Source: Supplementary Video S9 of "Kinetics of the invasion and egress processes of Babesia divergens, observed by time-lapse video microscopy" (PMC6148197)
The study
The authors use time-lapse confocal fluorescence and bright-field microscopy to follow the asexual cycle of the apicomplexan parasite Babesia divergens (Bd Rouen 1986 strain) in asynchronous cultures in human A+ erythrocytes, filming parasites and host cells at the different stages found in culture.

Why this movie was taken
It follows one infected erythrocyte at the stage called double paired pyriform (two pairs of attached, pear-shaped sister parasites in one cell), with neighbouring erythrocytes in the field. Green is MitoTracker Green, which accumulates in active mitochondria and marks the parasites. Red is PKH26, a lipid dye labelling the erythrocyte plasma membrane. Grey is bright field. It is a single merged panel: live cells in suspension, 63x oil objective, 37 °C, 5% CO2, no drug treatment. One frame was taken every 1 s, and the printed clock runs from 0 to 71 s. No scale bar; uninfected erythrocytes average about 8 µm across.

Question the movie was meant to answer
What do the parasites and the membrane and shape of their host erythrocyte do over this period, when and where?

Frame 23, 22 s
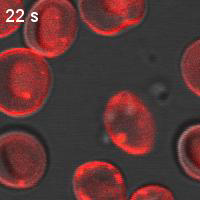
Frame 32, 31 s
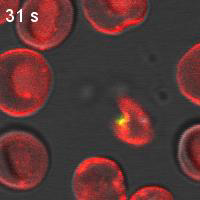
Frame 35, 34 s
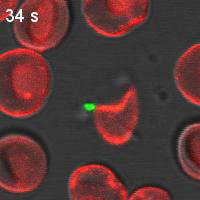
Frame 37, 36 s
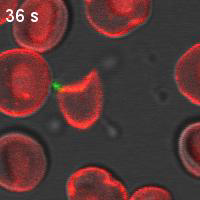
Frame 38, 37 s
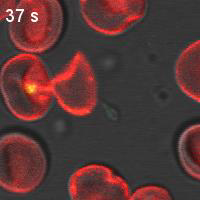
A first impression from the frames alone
A released parasite buckles the ghost and then tows it to an uninfected erythrocyte. Seen: at 31 s the ghost is folded around a parasite. From 32 s the parasite lies outside a pulled-out corner with a straight taut membrane line behind it, and ghost and parasite move together several micrometres until the parasite meets a neighbour at 36 s, while debris and other cells barely move. Established: related Babesia merozoites move with an actin–myosin gliding motor. Inference: the parasite grips membrane at one end and can drag a load as large as a whole ghost, giving a natural readout of motor force and adhesin strength. Towing by an egressed parasite is not mentioned in the background.

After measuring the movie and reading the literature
A moving parasite pulls an empty blood cell
In one event, after Babesia parasites leave a red blood cell, one parasite appears to fold the emptied cell, pull out a corner and drag the whole cell about 5-6 micrometres until it meets a healthy neighbour, much as the authors already describe these parasites dragging intact red cells.

What is untested comes first: no motor inhibitor, no tracer beads, no force, and one event. The pull itself is real. After its parasites leave, an emptied Babesia divergens host cell sits nearly still for several seconds. At 31 s (frame 32) it folds around a MitoTracker-bright parasite. From 32 s the parasite lies outside a drawn-out corner with a straight line of membrane behind it. By 36 s the ghost's centre has moved 48 px, about 5-6 um, more than half of it in the last second. Fixed specks move at most 1.3 px and the nearest cell 0.5 px, so drift cannot explain it and flow is unlikely. Two details go against a simple tow: in one step (frames 35-36) the ghost moves further than the parasite, and the parasite's distance from the ghost's leftmost point varies from about 2.5 to 10.5 px. At contact the parasite passes onto the neighbour, folds it and runs on; the ghost stays at the neighbour's edge. That is not directed delivery.

That the parasite pulls the ghost is likely (about 80%). That an actin-myosin motor does so is borrowed: cytochalasin D blocks B. bovis gliding and keeps B. divergens in the permeabilised cell.

Is it a returning parasite or the last to leave? The authors mark it as a release in Fig. 4d at 35 s and say the last one was trapped by the membrane. Bright-field spots suggest instead that it came from parasites already outside, while another spot left later at lower right. Little red lies over it at 33-34 s, but red is strong at 30-31 s and rises again at 35-36 s. I leave this even.

The wider phenomenon is in the source paper, which says merozoites 'dragged, flipped and rotated many erythrocytes'. In Video S1 I measured one intact cell moved about 60 px, near one cell diameter, while controls moved up to about 8 px. B. bovis merozoites also pull erythrocyte membrane as they depart. Ghost towing was seen in 0 of 5 other movies, one out of focus and most only sampled; in S10 released parasites stay near their ghost without towing it.

What is left as new is the load: an emptied host, once. Faster sampling, z-stacks and individually followed merozoites would show whether released parasites return to ghosts, and an actin inhibitor added after egress would test the motor.

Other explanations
1) Incomplete egress: the parasite is the last to leave, held by a membrane neck, so the ghost is dragged because it is caught. For: the authors' reading (S9 legend, 'trapped by the erythrocyte membrane'; Fig. 4d arrowhead at 35 s), yellow overlap at frames 31-32, red rising again at 36-37. Against: little red over the parasite at 34-35; another spot leaves later at lower right. About 50% for the attachment detail; it is still pulling by a motile parasite, so it does not compete with the main claim.
2) Stage drift or bulk flow: specks within 1.3 px and neighbour within 0.5 px. The specks may be stuck to the glass and the neighbour may be settled, so local flow is not fully tested; edge cells do move 2-7 px. About 7%.
3) Ghost refolds or recoils on its own and carries the parasite: would fit the fold at frame 32 and step 35-36; hardly fits a 33 px translation in the next second. About 8%.
4) Chance diffusion of the ghost: baseline wander of 3-13 px is well below 48 px. About 2%.
What the parasite pushes against (glass, medium, membrane) cannot be told.

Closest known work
Nearest: PMC6148197 (source, opened): same species and movement; intact erythrocytes dragged and deformed by free merozoites. What is left as new: the load is the emptied host, with a measured displacement, in one event.
PMC3323635 (opened, B. bovis 2012): departing merozoites visibly pull the erythrocyte membrane; gliding 1.2 um/s, inhibited by cytochalasin D and jasplakinolide. Differs: membrane pulling, no ghost translation described in the parts read.
PMC10002801 (opened by passages, B. divergens preprint): motility is required to escape the permeabilised cell; cytochalasin D keeps parasites inside; strong host deformation on contact. No ghost towing in the passages read. Published version PMC12872469: abstract only.
PMC11449297 (abstract only): optical tweezers already measure P. falciparum merozoite-erythrocyte attachment.
PMC12884444 (abstract only): traction force in Plasmodium sporozoites.

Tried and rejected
The first ghost segmentation jumped to the left neighbour after frame 37 (a check used instead). Template tracking of the dragged cell in S1 mistracked, scores down to 0.15; replaced by segmentation checked by eye, of which only frames 25-28 and 31-32 are trusted for that cell. Whole-field drift rejected; local flow judged unlikely, not excluded. A ghost tether across the neighbour at frames 38-40 cannot be told from a furrow in the neighbour, since attacked cells without a ghost furrow too; not claimed. My earlier '1-6 px' corner distance was x only and is corrected. Eight literature searches showed no ghost towing in the titles and abstract openings returned; a limited search.

